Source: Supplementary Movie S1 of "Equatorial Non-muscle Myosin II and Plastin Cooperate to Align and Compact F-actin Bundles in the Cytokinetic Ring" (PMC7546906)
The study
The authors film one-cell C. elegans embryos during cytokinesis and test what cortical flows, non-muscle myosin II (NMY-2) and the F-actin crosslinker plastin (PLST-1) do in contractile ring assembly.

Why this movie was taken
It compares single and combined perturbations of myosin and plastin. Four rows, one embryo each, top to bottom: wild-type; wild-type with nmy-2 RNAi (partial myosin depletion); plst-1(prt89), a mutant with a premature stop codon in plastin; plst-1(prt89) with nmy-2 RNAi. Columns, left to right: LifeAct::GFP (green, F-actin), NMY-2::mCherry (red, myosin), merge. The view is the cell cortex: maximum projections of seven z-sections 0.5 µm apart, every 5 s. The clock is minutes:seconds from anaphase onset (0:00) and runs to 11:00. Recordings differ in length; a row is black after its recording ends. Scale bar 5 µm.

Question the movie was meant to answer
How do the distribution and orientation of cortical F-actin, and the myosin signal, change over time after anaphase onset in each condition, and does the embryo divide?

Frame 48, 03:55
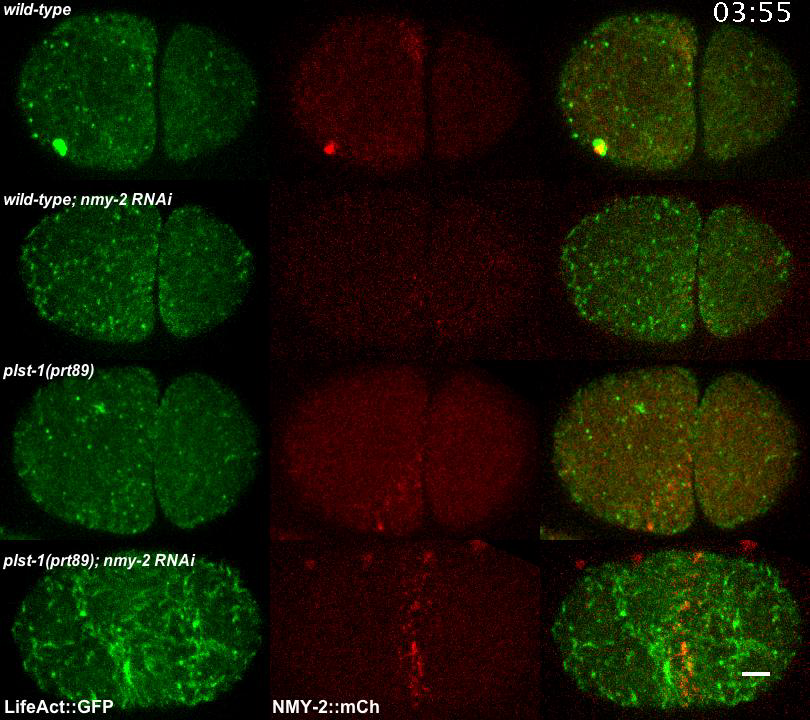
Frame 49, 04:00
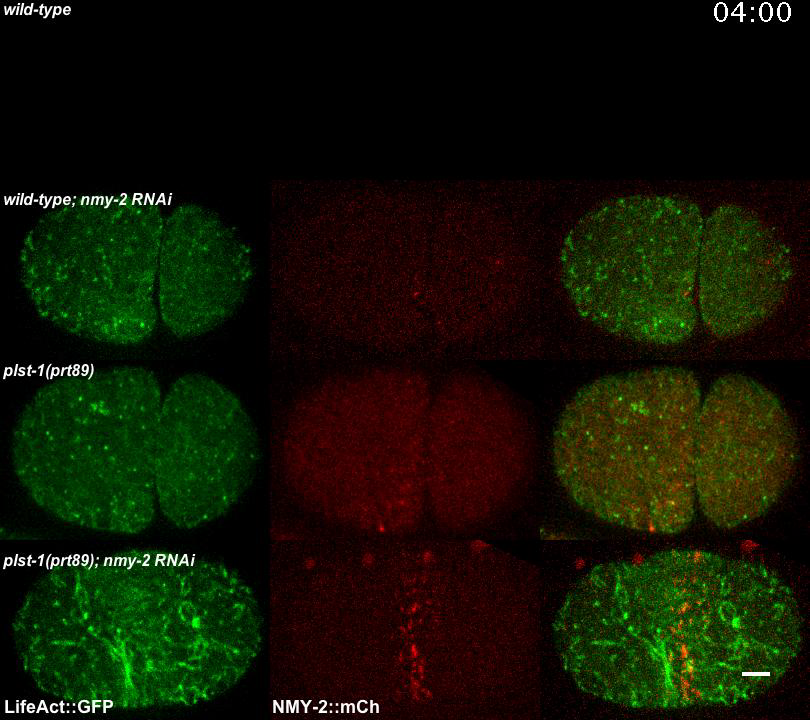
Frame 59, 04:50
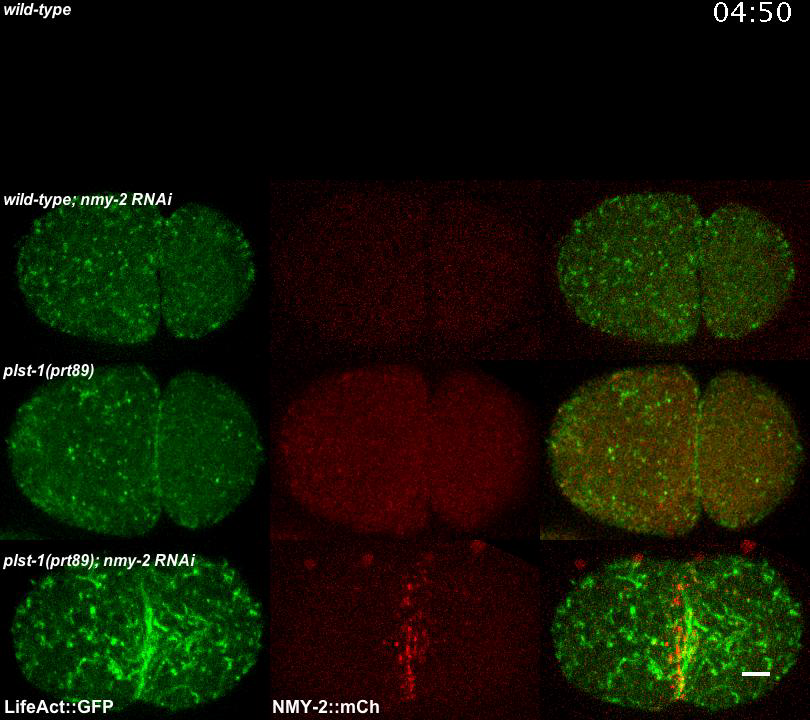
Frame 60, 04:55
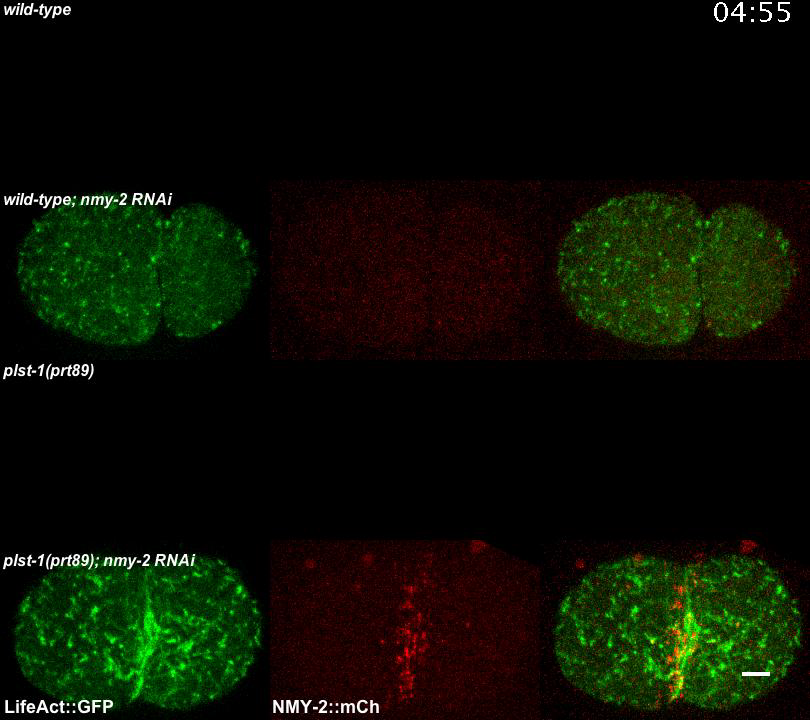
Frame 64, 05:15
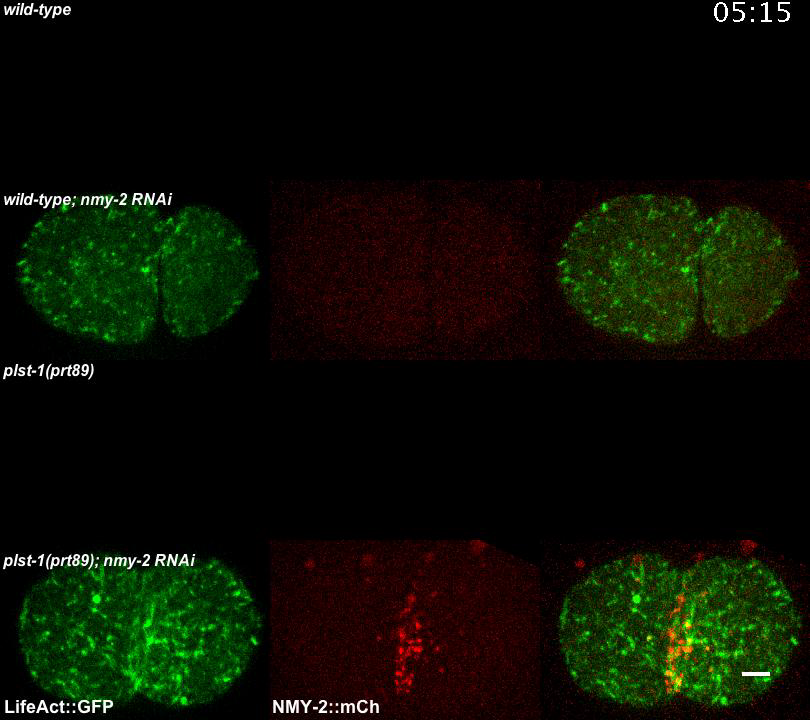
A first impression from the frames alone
The actin bundle and motor line form side by side, then actin switches to the other side of the motor. Seen: a transverse actin bundle forms about 3 µm anterior to the NMY-2 line near 3:45 to 4:05, then splays. From about 4:25 the densest actin lies just posterior to the line, and by 5:00 it overlaps the motor. Notches start only in this later phase. In the other embryos actin and NMY-2 largely overlap as the furrow forms. Inference: recruiting motor and bundling actin may be separable steps that normally need enough motor or crosslinker to coincide, and ingression may begin only when they overlap. The side switch argues against simple sliding of one bundle.

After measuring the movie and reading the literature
Actin cable beside, then on, myosin line
In the one filmed worm embryo short of both the motor myosin and the actin crosslinker plastin, the brightest actin cable lay 2 to 4.5 micrometres in front of the myosin line for 50 to 75 seconds, then faded as other actin brightened on or just behind the line, while a shallow furrow began at about the same moment and later regressed.

When a worm embryo divides, actin cables and the motor myosin gather in one equatorial belt. The first reader noticed that, in the embryo short of both myosin and plastin, they lay side by side and actin then changed sides. The paper gives one such embryo on film, so everything here is one event, and the causal claim cannot be tested.

The gap is real. Low in the embryo the actin peak stays more than 2 µm anterior of the myosin ridge for 15 consecutive frames, mid-embryo for 10; in the other three embryos no strip keeps such a gap for more than 3 frames. Shifting red against green gives about 3 µm independently. Registration is exact and bleed-through small. Shorter, smaller gaps do occur in the single perturbations.

The description needs amending. Mid-embryo, actin drifts in from about 7 µm anterior. Low down a second ridge appears near the myosin line by about frame 49, grows and takes over while the anterior cable splays away and fades: hand-over, not crossing. The posterior phase is clear only mid-embryo, where myosin has two strands. The anterior cable carries some myosin.

The claim that ingression waits for overlap is weakened. The notch first leaves its baseline at frame 52 and overlap at 53, which smoothing cannot separate, and the bottom notch has begun at frame 54 while the low gap is still 2.5 µm. Steady deepening does start after the switch, near frame 59. But overlap, myosin and time rise together, short-term changes correlate weakly (0.21 and 0.36), and the furrow regresses after frame 66 with overlap still high.

I favour misplaced, transient cables in a weakly convergent cortex. Convergence is positive in 14 of 14 pairs before the switch (2.5 µm/min), but falls to 8 of 14 during it, quiet late frames give 10 of 14, and my flow method underestimates speed. Rotation, chance and unlabelled myosin remain open.

The paper reports unstable bundles and slow myosin accumulation; its Figure 4A stops before this event and omits myosin. I found no offset described. PMC6857588 already shows actin and myosin uncoupling in time. What is left as new is the sustained lateral gap and its replacement in one embryo; actin and myosin positions in the authors' other double embryos would settle whether it is typical.

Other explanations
1. Separate recruitment of motor and bundling, overlap required for ingression (first reader; about 15% in full). For: sustained offset in the double embryo only; steady deepening follows the switch. Against: anterior cable carries some NMY-2; notch begins no later than overlap and while the low offset persists; overlap changes barely track notch changes (0.21).
2. Myosin amount sets ingression. For: myosin level predicts deepening at least as well (0.77 v 0.65); PMC6857588 reports deformation once equatorial myosin reached 13.9% of control. Against: myosin crosses my 3 SD line only at frame 59, after the first notch (a baseline with a rising trend makes this late), and keeps rising to about frame 73 while the furrow regresses.
3. Chance placement of one cable (about 15% as whole account). For: one event; several transverse ridges at any time. Against: it is the strongest ridge in frames 47-53 (5.0-5.5 v up to 4.0).
4. Misregistration or channel delay (<3%). Sign changes within minutes, differs by height, other rows centre near 0 (medians 0.00, -0.18, 0.18 µm).
5. Rotation under compression carrying actin in: bundles sweep from one side at frames 8-12; not excluded.
6. Hidden myosin: red shows transgenic NMY-2 only; Fig 1C lists endogenous NMY-2 as what partial nmy-2 RNAi lowers. Unlabelled myosin could lie elsewhere.

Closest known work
PMC6857588 (opened in passages, nearest apart from the source): in motor-dead myosin embryos actin reaches the equator on time, myosin recruitment is slower, bundles are slanted, and deformation waits. Same: actin and motor uncouple in time. Left as new: a sustained lateral gap of 2-4.5 µm between a cable and the myosin line, and its replacement, in 1 embryo.
PMC7546906 (source, opened in passages): same embryo and its disorder; no offset found.
PMC5117871 (opened in passages): flow compresses and aligns actin in the zygote; ingression peaks about 3 µm from alignment. Differs: lags between fields, not actin beside myosin.
PMC5673306 (opened in passages): human cells begin ingression in a randomly oriented network; no offset found in what I read.
PMC6803361 (opened in passages): compression induces rotational flow and fiber rupture; bears on a rival.
PMC1762308 (search opening only): myosin II reaches the S2 furrow independently of F-actin.

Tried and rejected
Misregistration, repeated frames and bleed-through as causes: rejected. A single sliding bundle: rejected low down (two ridges), partly true mid-embryo. Overlap as a prerequisite for the first notch: not supported. Overlap as a predictor of depth after frame 66: fails. My first percentages across rows used strips with noisy peaks, so the boldest claim now rests on run lengths. Mid-zone tracker points at frames 54-55 jump ridges and are not used; top-notch readings before frame 45 come from outline away from the equator and are not used. The row-4 green saturated-pixel count includes the white label and is not used.

